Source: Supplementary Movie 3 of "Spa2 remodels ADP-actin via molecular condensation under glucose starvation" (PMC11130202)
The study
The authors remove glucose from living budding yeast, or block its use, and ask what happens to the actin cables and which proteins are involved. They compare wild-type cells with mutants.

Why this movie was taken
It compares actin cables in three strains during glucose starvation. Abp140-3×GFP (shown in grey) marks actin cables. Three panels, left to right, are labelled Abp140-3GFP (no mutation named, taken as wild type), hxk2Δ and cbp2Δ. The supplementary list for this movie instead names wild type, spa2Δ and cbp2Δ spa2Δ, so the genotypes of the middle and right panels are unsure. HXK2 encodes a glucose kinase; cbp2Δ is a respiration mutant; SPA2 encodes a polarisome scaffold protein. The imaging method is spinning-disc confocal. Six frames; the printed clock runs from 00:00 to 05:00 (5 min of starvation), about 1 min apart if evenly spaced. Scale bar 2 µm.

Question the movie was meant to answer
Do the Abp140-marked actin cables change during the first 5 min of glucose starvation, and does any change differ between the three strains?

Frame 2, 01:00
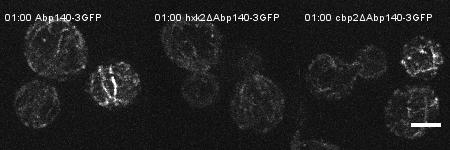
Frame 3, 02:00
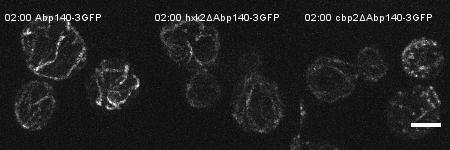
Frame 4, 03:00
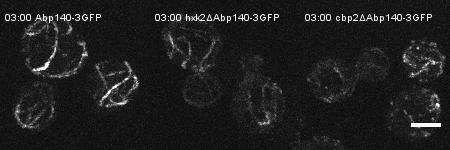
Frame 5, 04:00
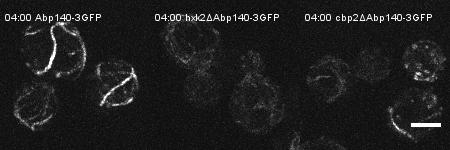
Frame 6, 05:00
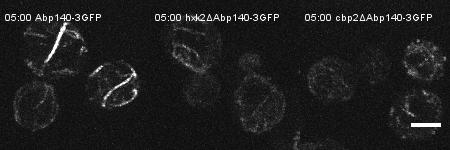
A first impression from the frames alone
A curved bundle straightens into a shorter, thicker rod as one end leaves its former cortical position. Seen: an arc at 03:00 becomes an S-shaped cable at 04:00, spanning two cortical sites, then a straight, thicker, brighter rod at 05:00. The rod keeps the upper end, while its lower end stops short of its former site. Inference: the S may be a bundle buckled between two anchors that springs straight when one end is released. Alternatively, filaments may slide to greater overlap (shorter and thicker), or crosslinking may stiffen the bundle. These predict different behaviour of total marker: conserved for sliding, rising for recruitment or new assembly.

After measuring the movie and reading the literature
A starved yeast actin bundle straightens in one cell
In one starved yeast cell a bright curved actin bundle is seen a minute later as a straight, brighter rod that looks about 30% shorter, but a flat movie with one frame per minute cannot tell real shortening from a bundle that tilted, was partly hidden or was rearranged.

The tests that would decide this (a z-stack, 1-2 s sampling, cutting one end) cannot be made from a flat six-frame movie. What follows rests on one cable, in 1 of 3 cells of the presumed wild-type panel.

When yeast lose glucose their actin cables become brighter within minutes. Here one cable is an arc at 03:00, S-shaped at 04:00 and a straight bright rod at 05:00. That change is real. The visible cable measures 3.73, 4.03 and 2.81 um, its contour-to-chord ratio falls from 1.14 to 1.01, and brightness per length rises from 501 to 708. Frames are not duplicated or shifted by more than about 1 px, and the label does not hide a continuation. Other parts of the first report are weaker. Fitted width changes only from 0.17 to 0.19 um. The upper end moves about 0.3 um. The lower end stops 0.8 um short, but a dim strand still runs toward its old place.

The traced total is flat in the last minute (30.5k, 30.1k), after a 35% rise. This looks like conserved marker, but several measurements limit it. Including the second arm gives a 6-12% fall. The one steady control rod varies by 14-20%. Bright pixels are clipped. Whole-cell signal falls 8.5%. Sliding, tilt, folding and cable exchange therefore all remain possible. Spring release alone predicts a rod near 4 um, so it is unlikely by itself. Evidence on focus is mixed: away from the rod the correlation is steady in the same cell and in the right neighbour, but drops from 0.39 to 0.19 in the lower-left neighbour.

None of five other movies opened shows the sequence by eye, but none is an unmodified wild type at this frame rate. Curved bundles stay curved in Movie 9 and a hook persists in Movie 10, both in Spa2 truncations; a straight rod later bends in Movie 5.

The paper reports Spa2-dependent bundling at 5 min but, in what I read, no shapes or lengths of single cables over time. It says purified Spa2 bundles elongate without contracting. Motor-free contraction is known for anillin in vitro.

Committed view: a real but single event. Most likely one bundle straightened and reoriented, with much of the shortening apparent (0.45). A different or merged cable is next (0.2), then true shortening (0.15), mixed or other causes (0.14), buckle release alone (0.05) and artefact (0.01). Mechanism is untested.

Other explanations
Shares are exclusive main causes and add to 1 with the 0.45 above.
(1) A different cable, or merging of cables, between frames: 0.2. For: 1-min gap; other cables change too (correlations 0.19-0.72); a second arm joins the top. Against: similar total and region.
(2) True shortening by sliding to more overlap, or retraction of the tail: 0.15. For: traced total flat (30.5k, 30.1k) while length falls 30% and brightness per length rises 41%. Against: 1 event; total falls 6-12% if the right arm is included; control scatter 14-20%; clipping; residual dim strand.
(3) A sprung buckle released at one end, alone: 0.05. For: S shape, then straight. Against: release should leave about 4.0 um, not 2.8; no recoil can be seen at 1 min; the lower end may still be tethered; a hooked bundle with an apparently free end stays hooked in Movie 10, but that is a Spa2(1-281) cell and its end may touch the cortex.
(4) Mixed or other causes, including local recruitment, new assembly or stiffening by crosslinkers: 0.14. The total rose 35% from 03:00 to 04:00 but not in the last minute; given the scatter a modest rise is not excluded.
(5) Frame or label artefact: 0.01.

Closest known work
Nearest, opened: PMC11130202. Same: bright Abp140 bundles in starved cells within 5 min. Left as new: one cable followed over 1 min as it straightens and looks shorter.
PMC5349148 (opened in passages): Abp140-GFP cables persist in live glucose-depleted yeast; no straightening in the passages read. It cites Xu and Bretscher 2014 (myosin V on stabilized cables), not opened and not found by search.
PMC8319318 (opened in passages): anillin, a motor-free crosslinker, slides filaments to greater overlap and contracts bundles in vitro; same proposed mechanics, different protein and system.
PMC8960877 (abstract only): filopodia buckle, shrink and twist. PMC8635511 (abstract only): actin-cofilin rods under metabolic stress in Dictyostelium.

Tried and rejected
Not supported: duplicated or shifted frames and a rod continuing under the label. Bleaching cannot brighten the rod, but with whole-cell signal down 8.5% it is not excluded as a contribution to the other losses. A cell-edge test for focus change gave unusable values in the directions facing neighbours. Other movies were judged by eye, without automatic counting. Nine literature searches found no report of this event.

